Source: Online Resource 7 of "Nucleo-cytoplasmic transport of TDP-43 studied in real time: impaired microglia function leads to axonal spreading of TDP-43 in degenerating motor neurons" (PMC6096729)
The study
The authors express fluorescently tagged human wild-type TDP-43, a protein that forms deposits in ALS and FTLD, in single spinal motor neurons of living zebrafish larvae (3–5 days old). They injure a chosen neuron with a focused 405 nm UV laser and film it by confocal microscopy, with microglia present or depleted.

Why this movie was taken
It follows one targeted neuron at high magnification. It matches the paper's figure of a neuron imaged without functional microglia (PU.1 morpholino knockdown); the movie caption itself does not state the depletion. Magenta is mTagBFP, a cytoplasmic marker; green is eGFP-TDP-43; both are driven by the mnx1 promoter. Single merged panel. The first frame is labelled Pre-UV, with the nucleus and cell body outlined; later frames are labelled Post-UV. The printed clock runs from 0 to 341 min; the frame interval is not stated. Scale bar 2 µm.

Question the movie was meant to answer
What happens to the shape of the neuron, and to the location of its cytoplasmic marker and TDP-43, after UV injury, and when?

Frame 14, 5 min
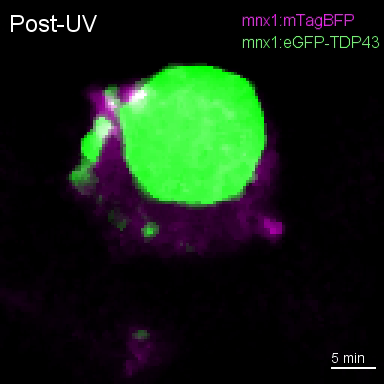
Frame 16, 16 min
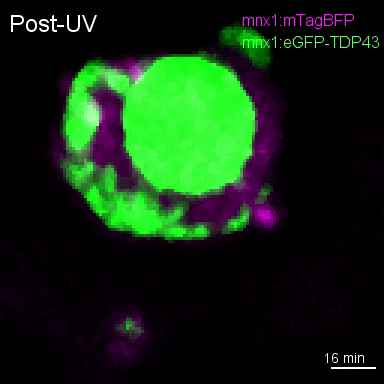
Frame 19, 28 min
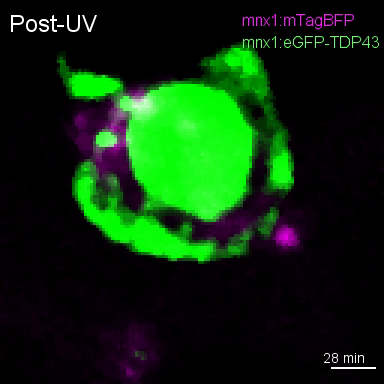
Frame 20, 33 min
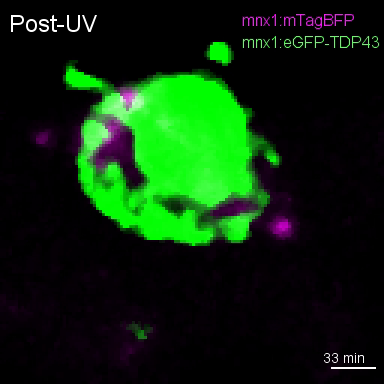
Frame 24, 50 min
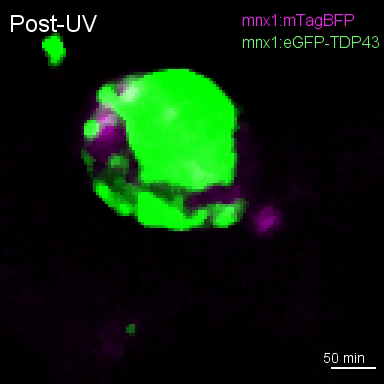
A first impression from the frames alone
A short-lived TDP-43-rich cap appears, then collapses in the same interval as the mTagBFP loss. Frames: a small patch at 16 min becomes a broad crescent with a smooth outer edge by 22 min. By 28 min it has shrunk to a clump, and by 33 min only a droplet remains. Much of the apparent soma swelling at 22 min is this cap, so the cell may not swell evenly. Its collapse falls in the same interval as the abrupt mTagBFP drop. Inference: the cap may be a large bleb whose rupture permeabilises the cell, making swelling, marker loss and distortion one local event. A focal shift in that interval is a competing explanation.

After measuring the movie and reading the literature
Dying neuron balloons, perhaps unevenly, then deflates
In one injured zebrafish neuron, a bright cap seen well at a single time point is most likely part of the swelling cell body that the paper already shows, made to look like a separate crescent by the movie's contrast, and whether its rupture empties the cell was not tested.

What cannot be tested comes first: this movie has no membrane marker, no entry dye, no raw volumes, and one image about every 5.5 min. Whether rupture of a cap empties the cell is therefore unanswered.

After a UV hit, this one motor neuron redistributes TDP-43, swells, loses its soluble blue marker and deflates. The first reader singled out a TDP-43 cap at 16-33 min as a possible bleb. The sequence patch, crescent, clump, droplet is in the pixels, but the full crescent exists at one time point, as frame 17 repeats frame 16.

Its isolation is partly display. The movie shows black between nucleus and cap in green, while Fig. 6ci, same cell and time, shows TDP-43 across one round body. The cap's right arm holds as much blue marker as nearby cytoplasm, and the blue outline itself grows from 64 to 77 um2. I therefore read most of the cap as swollen soma, at about 70%. Against this, the 16-min patch lies outside the blue edge, the top of the crescent is blue-poor, and the 28-min clump sits where blue is gone.

Two parts of the finding are weaker than stated. Green outside the blue outline is only 3.5 of an 18 um2 gain, so the cap is not much of the swelling. One-sided growth is about 0.9 um if corrected by a nearby process but 0.3 um by the bead, and both belong to the dying cell.

The marker falls abruptly between 22 and 28 min, when the crescent becomes a clump. Two-colour area falls in that interval and more in the next. A shared displacement of 19-23 px occurs at the same time, so part of the apparent collapse is movement or refocus. Marker is also lost from the lower arc and nuclear region by that frame, so no starting site is resolved.

Of three other movies, none shows a matching blue-poor cap that forms and collapses. Two show swelling then collapse. In movie 5 green leads blue by about 10 px as expansion begins. Movie 6 has a persistent pole cap confounded by a field jump.

The paper already states the main event: swollen neurons become spherical, citing this frame, and within minutes shrink and lose most cytoplasmic signal. Balloon-like protrusion together with membrane failure is known in pyroptotic macrophages. What is left is a blue-poor edge in one cell, of unknown cause.

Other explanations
1. Local bleb that ruptures and empties the cell (first reader): about 15%. For: patch beyond BFP at 16 min, BFP-poor top, shared 22-28 min interval. Against: no neck in Fig. 6ci; normal BFP in the right arm; by the same frame BFP also falls in the lower arc (39 to 20, fixed mask, drift affected) and nuclear region (46 to 20), so no leading site is resolved. Not excluded.
2. Focal or stage shift as the whole cause: about 10%; very likely a contributor. For: shared 19-23 px shift from 22 to 28 min; neighbouring somata also appear lower at 33 min in Fig. 6b (by eye). Against: BFP never returns; the paper describes the same sequence in other cells. Not separable without z-stacks.
3. Display contrast: explains the dark gap and hard crescent, not the changed outline.
4. BFP-poor top from channel timing, focus or weak signal at a thin edge: as likely as a local leak. Lower edges of the two channels agree within 0-4 px at 22 min, against a simple lateral offset only.
5. Microglial or neighbour process: about 5%; PU.1 knockdown and neuron-driven GFP argue against it; not tested.

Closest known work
Nearest, opened: PMC6096729, the source: same cell, same swelling to a sphere and rapid marker loss. What is left beyond it: possible one-sidedness and a BFP-poor TDP-43 edge, each from this one cell.
PMC6294780 (opened, passages): in pyroptotic macrophages balloon-like protrusions form together with loss of membrane integrity (Sytox entry) after osmotic swelling; same linked event, different cell and trigger, and with the dye missing here.
PMC4553390 (opened, passages): same UV method in zebrafish spinal neurons; reports soma shrinkage, axonal blebbing and AnnexinV, no swelling or cap in the passages read.
PMC3513597 and PMC3758302 (abstracts in search only): swelling, blebbing and rupture in oncosis and in injured neurons.

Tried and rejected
The fixed-mask collapse is inflated by drift. Drift correction of the growth gave 0.3 or 0.9 um depending on the reference, so one-sidedness is not firm. Threshold outlines of dim BFP depend on the threshold chosen. Movie 6 rejected as clean support: field jump, and my top-edge measure was clamped at y=60. Movie 5 edges clamped at y=30 from frame 25, so only frames 21-24 count. A check returned nothing and was rerun as a check. Red and blue in the saturated green nucleus were not used as a ratio. The call limit is reached, so no further test could be run for this revision.

